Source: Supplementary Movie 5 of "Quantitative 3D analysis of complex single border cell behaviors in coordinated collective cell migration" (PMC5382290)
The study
The authors film border cell clusters migrating between nurse cells in isolated, living Drosophila egg chambers, and build software to segment and track every cell and nucleus in 3D. A cluster is a central pair of polar cells surrounded by border cells. Coordinated movement is called running (cells move in the same direction) or rotating (cells turn about an axis).

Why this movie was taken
It compares one running and one rotating wild-type cluster, stacked one above the other; the panels are not labelled by mode. These are computer reconstructions from confocal stacks (membranes PH-GFP, nuclei histone-RFP), not raw fluorescence. Colours mark cell identity, not a reporter level; nuclei are dark. The yellow line is the polar axis, through the centres of the two polar cells; the light grey sheet is the polar plane, perpendicular to it. Time point numbers are printed, 1 to 40 in the frames seen; the study's stacks were 1 to 1.5 min apart. No scale bar; voxels are 0.33 µm.

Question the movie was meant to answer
How does the orientation of the polar cell pair behave over time in each mode of movement?

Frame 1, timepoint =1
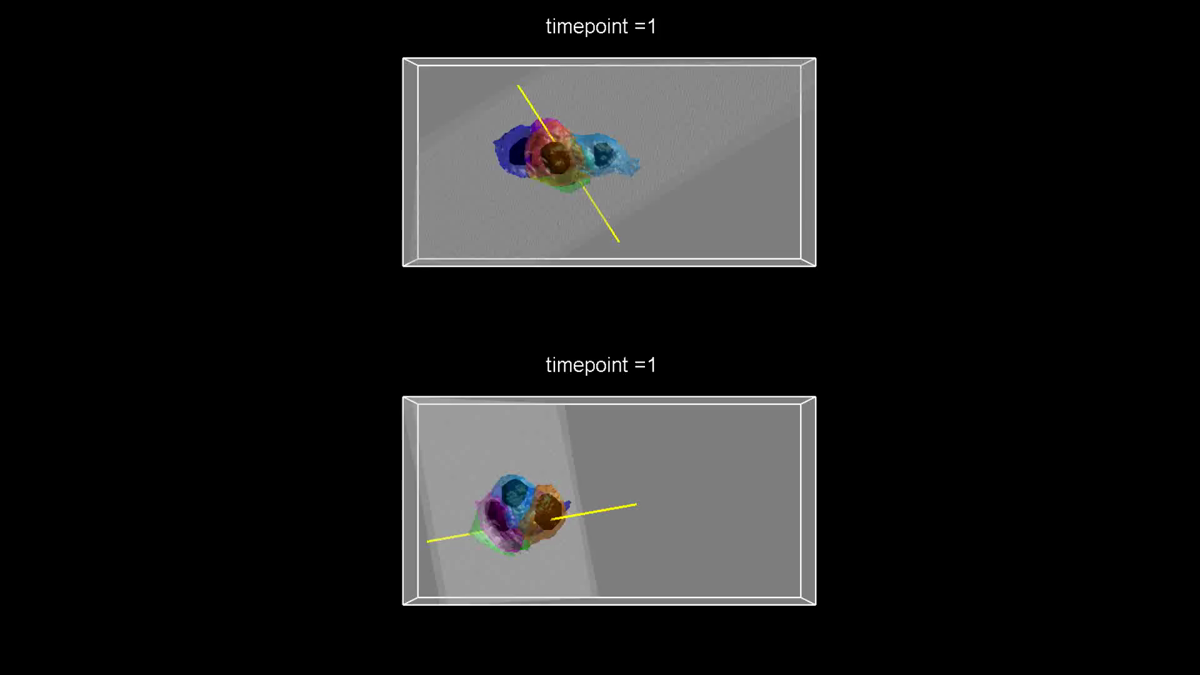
A border cell cluster is a small group of follicle cells that leaves the anterior epithelium of the egg chamber and squeezes between the nurse cells toward the oocyte. From other work, the two central polar cells are not themselves migratory. They secrete the cytokine Unpaired, whose JAK/STAT signalling both specifies the surrounding border cells and is needed for their migration (PMC4938652). Those cells pull by Rac-driven protrusions, steered by PVR and EGFR ligands from the oocyte, and E-cadherin gives them grip on nurse cells and on each other. Because the polar pair is held in the core, its axis works as a compass needle for the whole group: it should hold its direction if cells advance in parallel and swing if they turn together.

At this first time point the two clusters differ in shape. The upper one is stretched, with one cell at each end and one of these tapering into a ragged tip that is probably a protrusion; its polar axis crosses the long dimension steeply. The lower one is compact and rounded, its border cells packed around the core. In the view its polar axis points along the length of the imaged volume, presumably the migration path, but the broad polar plane shows that it also leans strongly in depth, so it probably lies some 40° off the path. Shape suggests the upper cluster is running, but a single time point cannot show movement.

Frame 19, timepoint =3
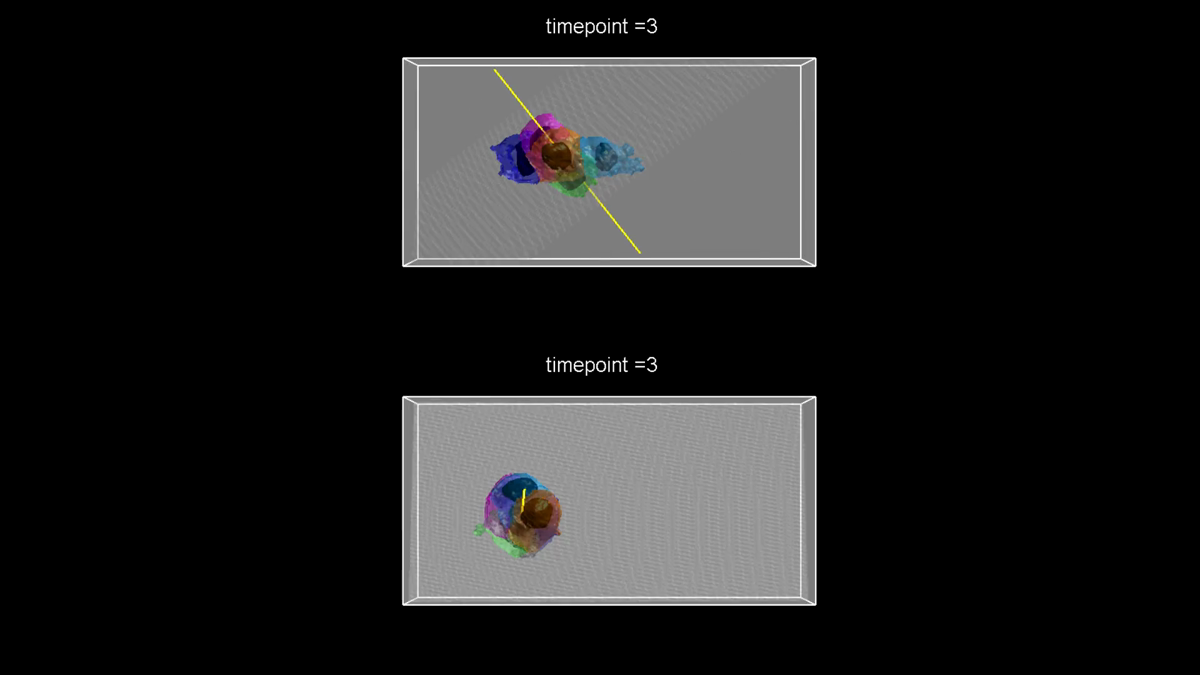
The lower cluster is turning in place, which makes it the likely rotating one. In two intervals, about 2 to 3 min, its polar axis tilts slightly and then swings almost end-on to the viewer, so the polar plane now faces us. Most of the swing falls in the second interval. The border cells shift too: the one at the front moves inward across the near face, while the one that faced us at the rear slips largely out of view. The cluster barely advances. Core and shell moving together suggest rolling as a unit, probably through traction on nurse cells passed inward by E-cadherin contacts. However, the two polar centres lie close together, so a small relative shift could exaggerate the swing.

The upper cluster's axis flattens and then swings most of the way back, a wobble rather than sustained turning. Its end cells keep their places, and the tapered cell's tip becomes more ragged, probably remodelling protrusions. Little net advance is visible, so running is still unproven.

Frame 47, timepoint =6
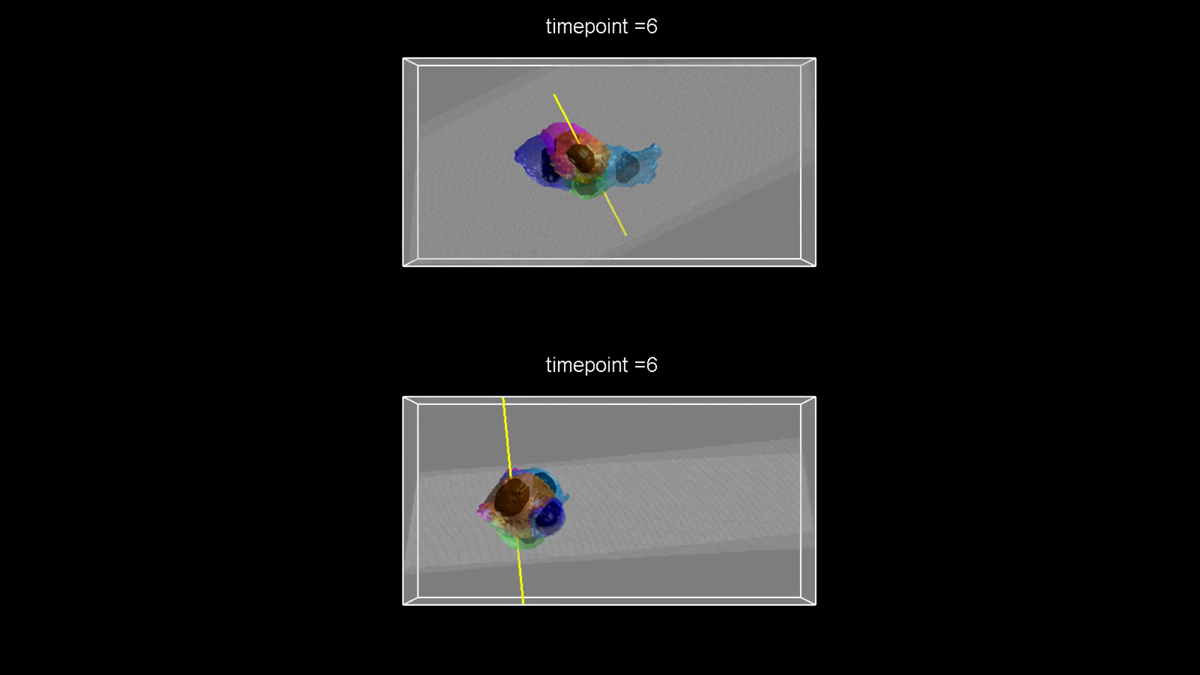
The upper cluster is now running. Its nuclei shift toward the tapered cell by roughly a sixth of the cluster's length while the end cells keep their places, so the group advances without rolling. The leading cell remodels its tip from a fringe of fingers to a blunt edge, then a fork, as expected if protrusions are tried and withdrawn. The polar axis still wobbles, also in depth, but keeps its general slant.

The lower cluster keeps turning with little advance: the near-face cell moves rearward as another comes into view at the front. Its polar axis goes from end-on to crosswise in the view in one interval, but the polar plane still faces us broadly, so the axis keeps a strong lean in depth and its true tilt is probably nearer 40° than 90°. The border cells shift somewhat less in that interval, so a little slip of the polar pair within its shell is possible, though hidden turning could account for it. The axis then only rocks while the shell keeps moving, and the cell near one end of it barely shifts. The cluster may now be spinning roughly about its polar axis, which would leave that axis nearly still.

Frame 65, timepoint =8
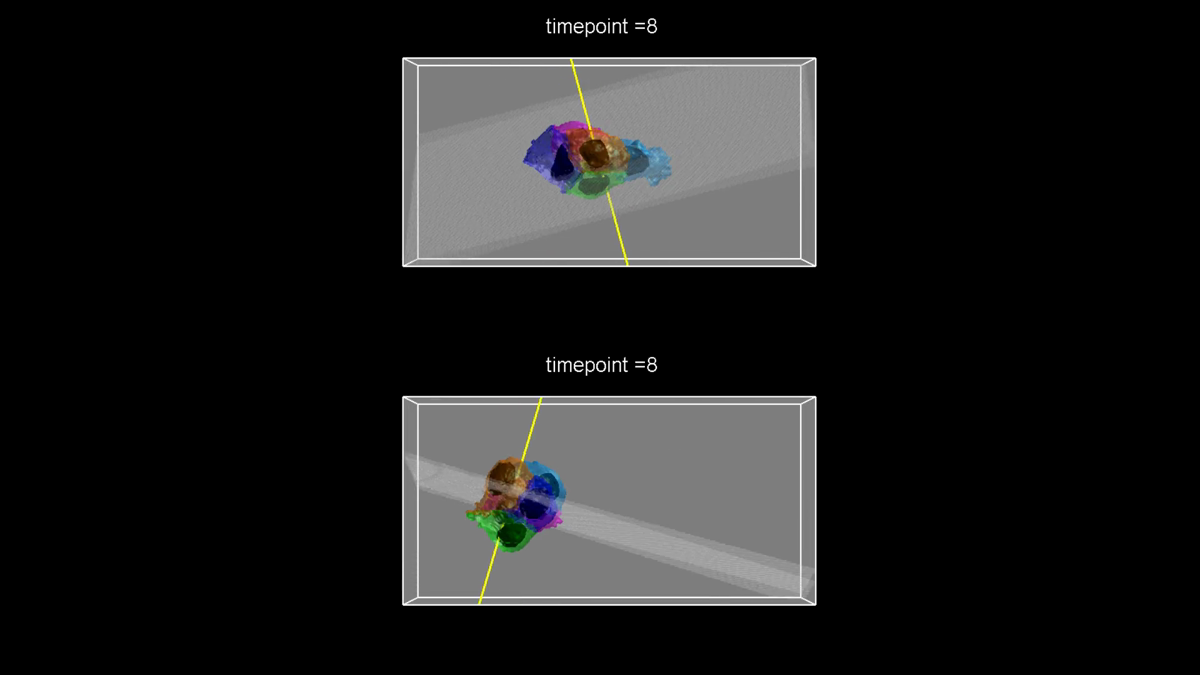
The lower cluster keeps tumbling without travelling, and its polar axis now turns with it. The axis tilts the same way in both intervals, about 20° in all, and swings up out of depth until it lies nearly in the viewing plane, with the polar plane almost edge-on. That weakens my guess that the cluster spins about this axis, which would have left it still. The near-face cell moves outward and rearward, the front cell's nucleus shifts inward, and another cell is exposed below. This newly exposed cell has a ragged rear edge, while the small spike at the front has gone. If these are protrusions, traction is probably off the migration path, which would favour turning over advance.

The upper cluster still runs: its nuclei and both ends move forward by roughly a tenth of its length, with neighbours holding their order. Its leader trades the fork for a knobbly tip. The axis nonetheless steepens by about 10°, so running does not lock the polar pair.

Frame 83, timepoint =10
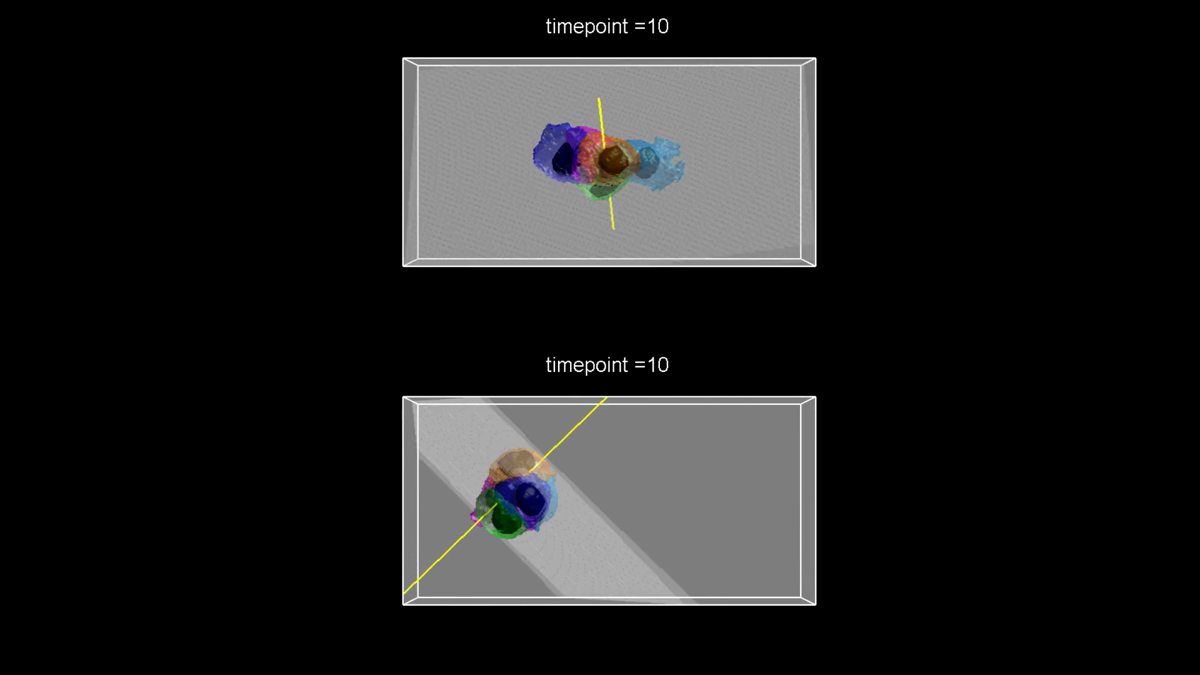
The lower cluster now turns with core and shell closely coupled. Its polar axis tilts the same way in both intervals, about 17° then 12°, and begins to lean back into depth, so the polar plane broadens again. The border cells turn in the same sense: the upper cell slides forward, the lower cell shifts rearward, and the front cell slips down and partly behind. The upper cell's nucleus circles the centre by nearly 30°, matching the axis, so E-cadherin contacts are probably carrying the torque inward this time. The ragged rear edge I suspected of pulling off-path has smoothed away while turning continues, so that protrusion is not needed to sustain it.

The upper cluster keeps advancing, with its neighbours in order, by just under a tenth of its length. The leader's tip opens into a fork again, and the rear cell draws in its trailing edge and rounds up while its nucleus barely moves. The polar axis holds still for one interval, then tips sharply in depth. With no matching roll of the shell, this probably reflects the polar cells shifting inside it.

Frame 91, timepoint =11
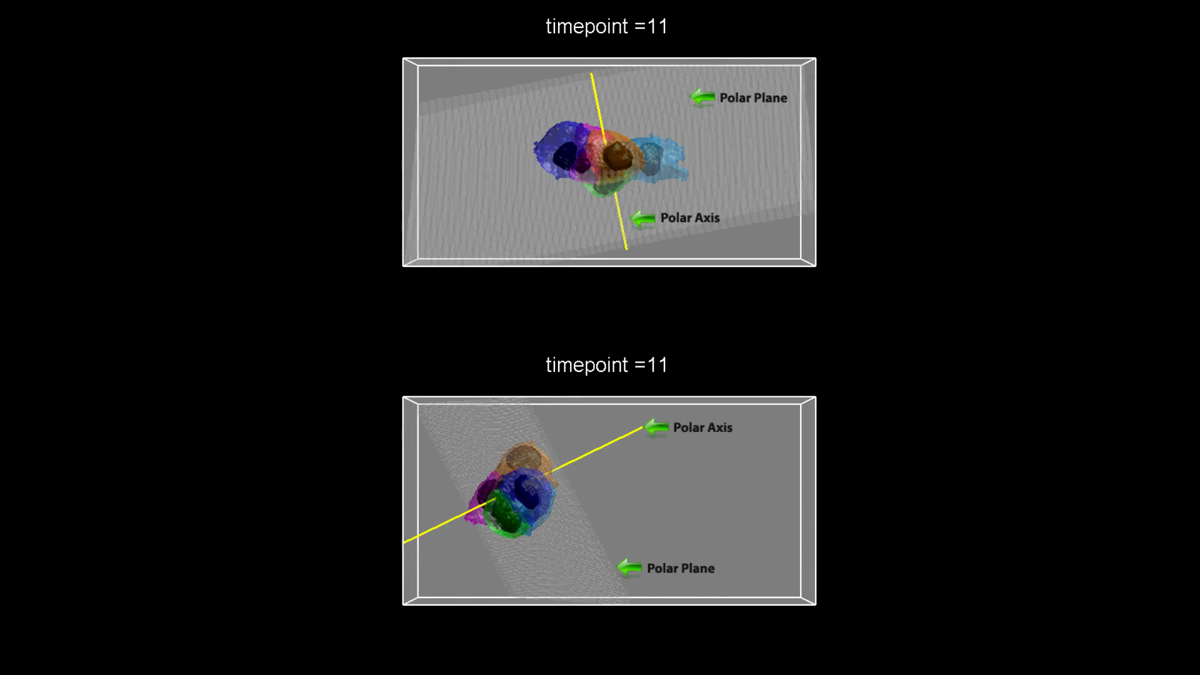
The lower cluster's polar pair turns the same way for another interval, by about 18°, so its polar axis has now swung steadily since timepoint 6, while the cluster stays where it is. The shell follows only in part. The upper cell slides slightly forward in the same sense, but the nuclei of the front and lower cells barely move, and the lower cell draws inward, exposing the rear neighbour and its ragged outer edge. The tight coupling I described at timepoint 10 was therefore temporary: the polar pair probably slips a little against the border cells, though some shell turning could be hidden in depth. The exposed edge may be a protrusion pulling rearward.

The upper cluster creeps on by a few percent of its length, its cells in order, and the leader replaces its fork with a narrow finger. Its axis tips partway back in depth, with only about 5° of tilt, so the last swing was a wobble, not the start of a roll.

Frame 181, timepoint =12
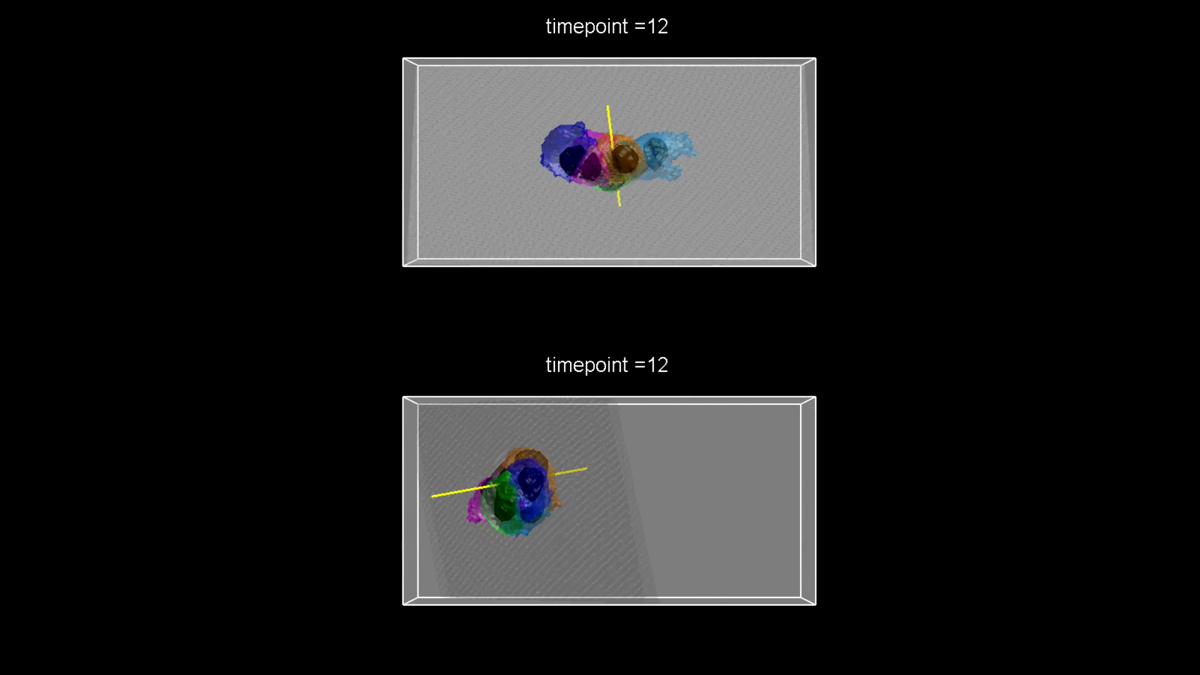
The lower cluster keeps turning in place, and the shell now clearly takes part again. The front cell and the lower cell both slide upward across the near face, while the upper cell slips partly behind them, so the cluster is probably rolling about a line close to its migration path. Its polar axis tilts about 16° further in the same sense and also leans steeply in depth. A roll close to the polar axis would change that axis little, so the extra lean suggests a second component of turning or renewed slip of the polar pair. The rear cell's ragged edge persists without drawing the cluster rearward.

The upper cluster runs on by about 5% of its length, its nuclei advancing almost together, and the leader's finger broadens into a fork. Its axis again tips strongly in depth. The lower cell tucks behind as a neighbour becomes more exposed, so a slight roll of the shell may add to this wobble, which I had attributed to the polar cells alone.

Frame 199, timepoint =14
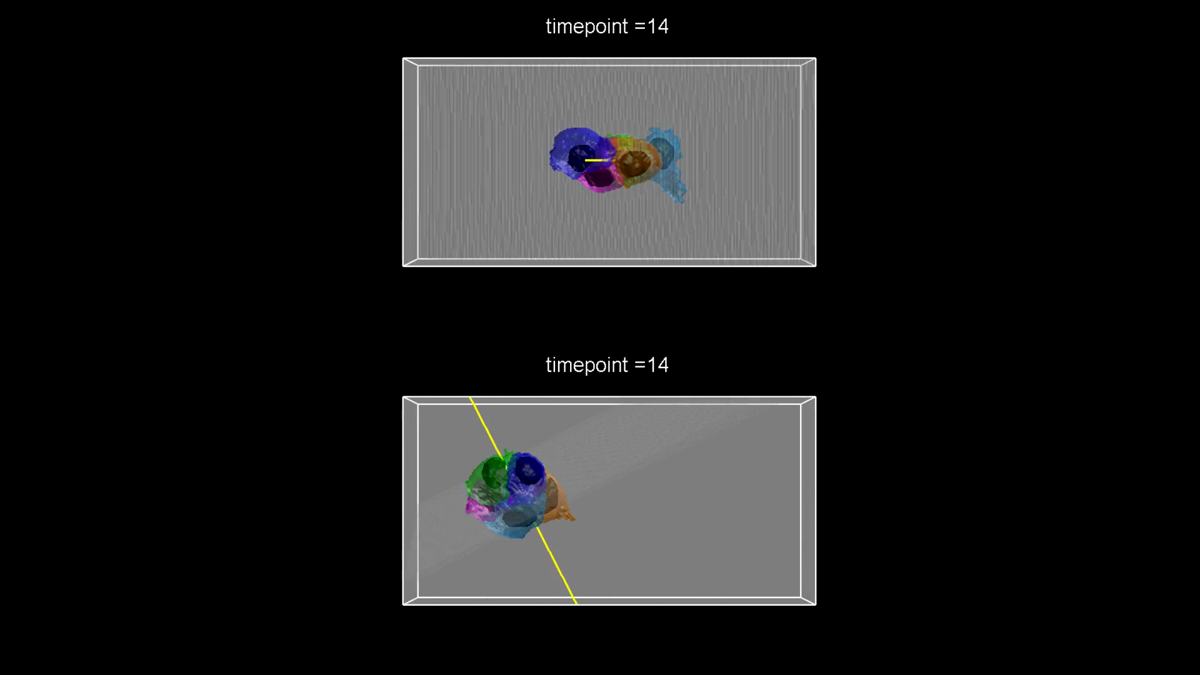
The lower cluster's rotation speeds up, and core and shell again turn together. Its polar axis swings in the same sense by about 45° and then nearly 30°, the fastest sustained turning so far. The upper border cell slips round to the front, the near rear cell climbs, and another emerges low on the near face. My roll about the migration path was therefore only one component. The cell now at the front extends a pointed, probably protrusive tip, yet the cluster barely travels; its traction may feed turning instead.

The upper cluster's nuclei advance by about 5% of its length, in order, while the leader's tip retracts into a sideways fork with one longer prong and the rear closes up, shortening the group. The rear cell's side finger lasts one time point. The polar axis becomes nearly end-on. A mid-cluster cell shifts down the near face while one behind appears at the upper edge, so a partial roll during running now looks likelier than polar-cell wobble alone.

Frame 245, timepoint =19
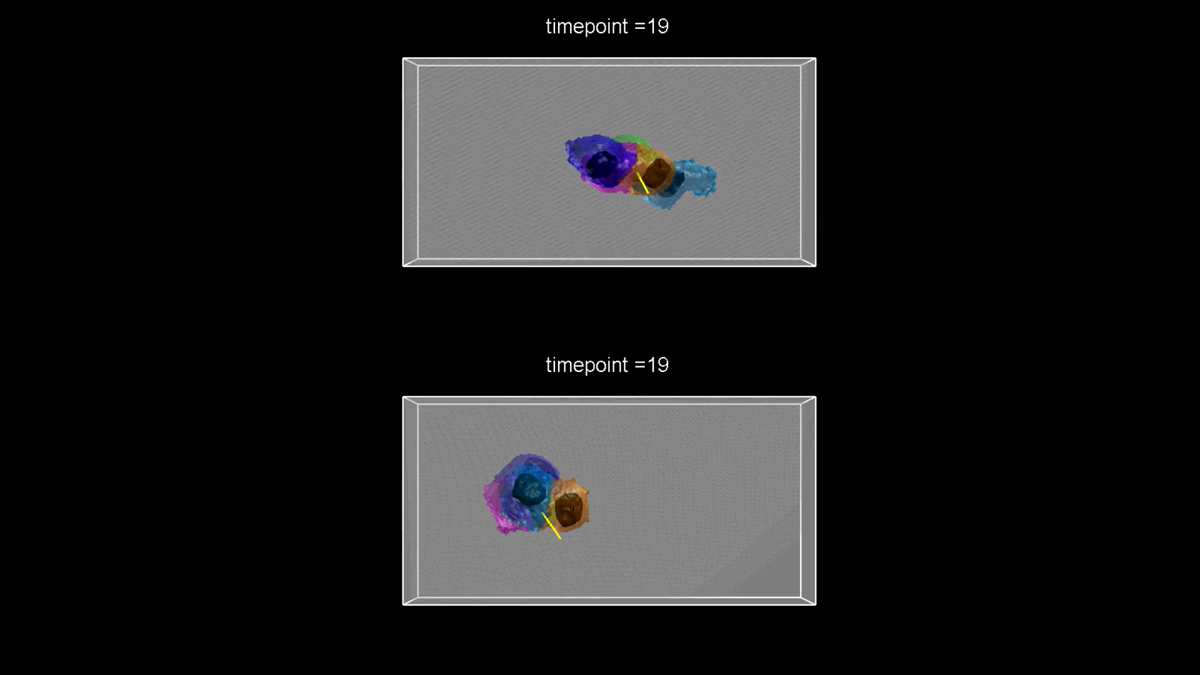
The lower cluster makes a clear roll about its migration path, carrying the polar pair with it. The cells on the near face climb, the uppermost cell passes over the top and out of view, the low cell rises to the middle of the near face, and the front cell comes round from behind. The polar axis tilts only about 20° more to timepoint 17, then leans steeply in depth until nearly end-on by 19, as expected if core and shell roll together. The front cell withdraws its pointed tip while rolling continues. The cluster now advances by roughly a fifth of its width, so rotation and travel are not exclusive.

The upper cluster runs on by about 15% of its length in largely the same order. Its leader's sideways fork gives way to a blunt forward lobe, probably a better-aimed protrusion. Its axis stays close to end-on with modest wobble, so the partial roll I favoured has not become sustained turning.

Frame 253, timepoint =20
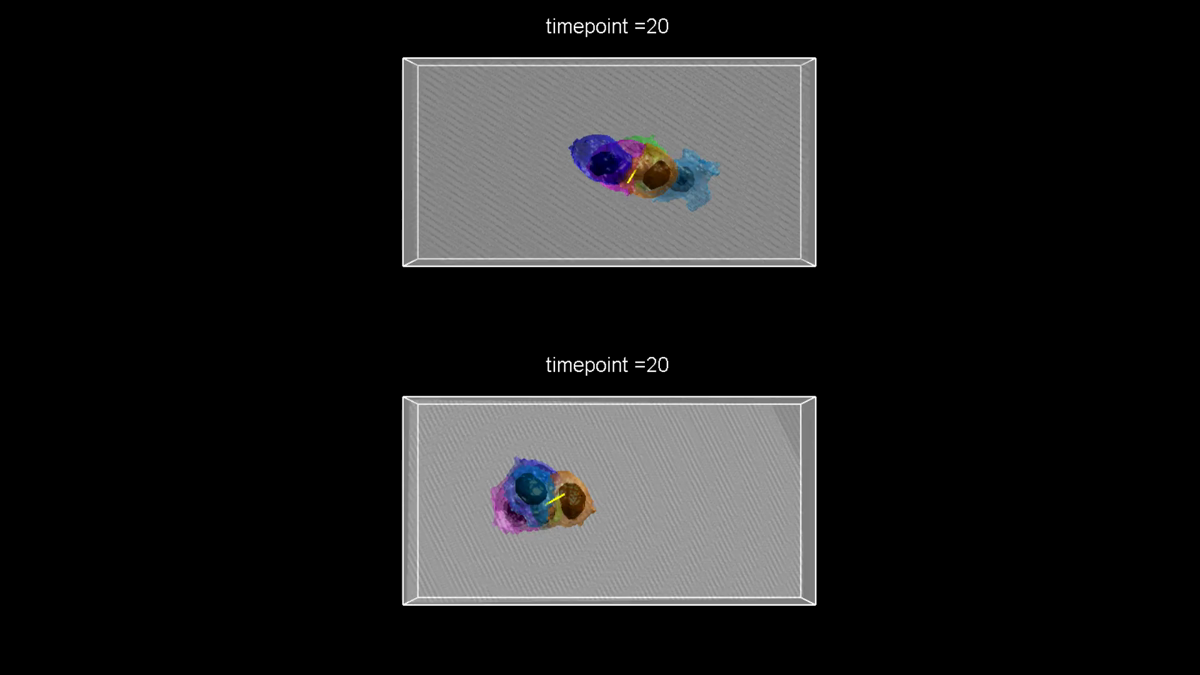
The lower cluster keeps rolling by a small step, without the jump its polar axis suggests. The axis swings through more than 80° in the view, but it is close to end-on, where a modest tilt in depth looks like a large turn. The shell moves far less. The front cell's nucleus climbs and edges forward, the near-face cell's nucleus hardly shifts, and the uppermost cell recedes farther as the rear cell's nucleus comes into view below. Shell rolling thus probably accounts for part of the swing, with some polar-cell slip. The front cell draws in its upper bumps and points a short tip forward, as the cluster gains only a few percent of its width.

In the upper cluster, the leader's nucleus advances by about 5% of cluster length while the two nuclei behind barely move, so the leader probably stretches ahead rather than the group moving as one. Its lobe spreads into a broad fork, and the rear edge closes up. This cluster's near-end-on axis also reverses its apparent slant while cell order holds, indicating wobble rather than rolling.

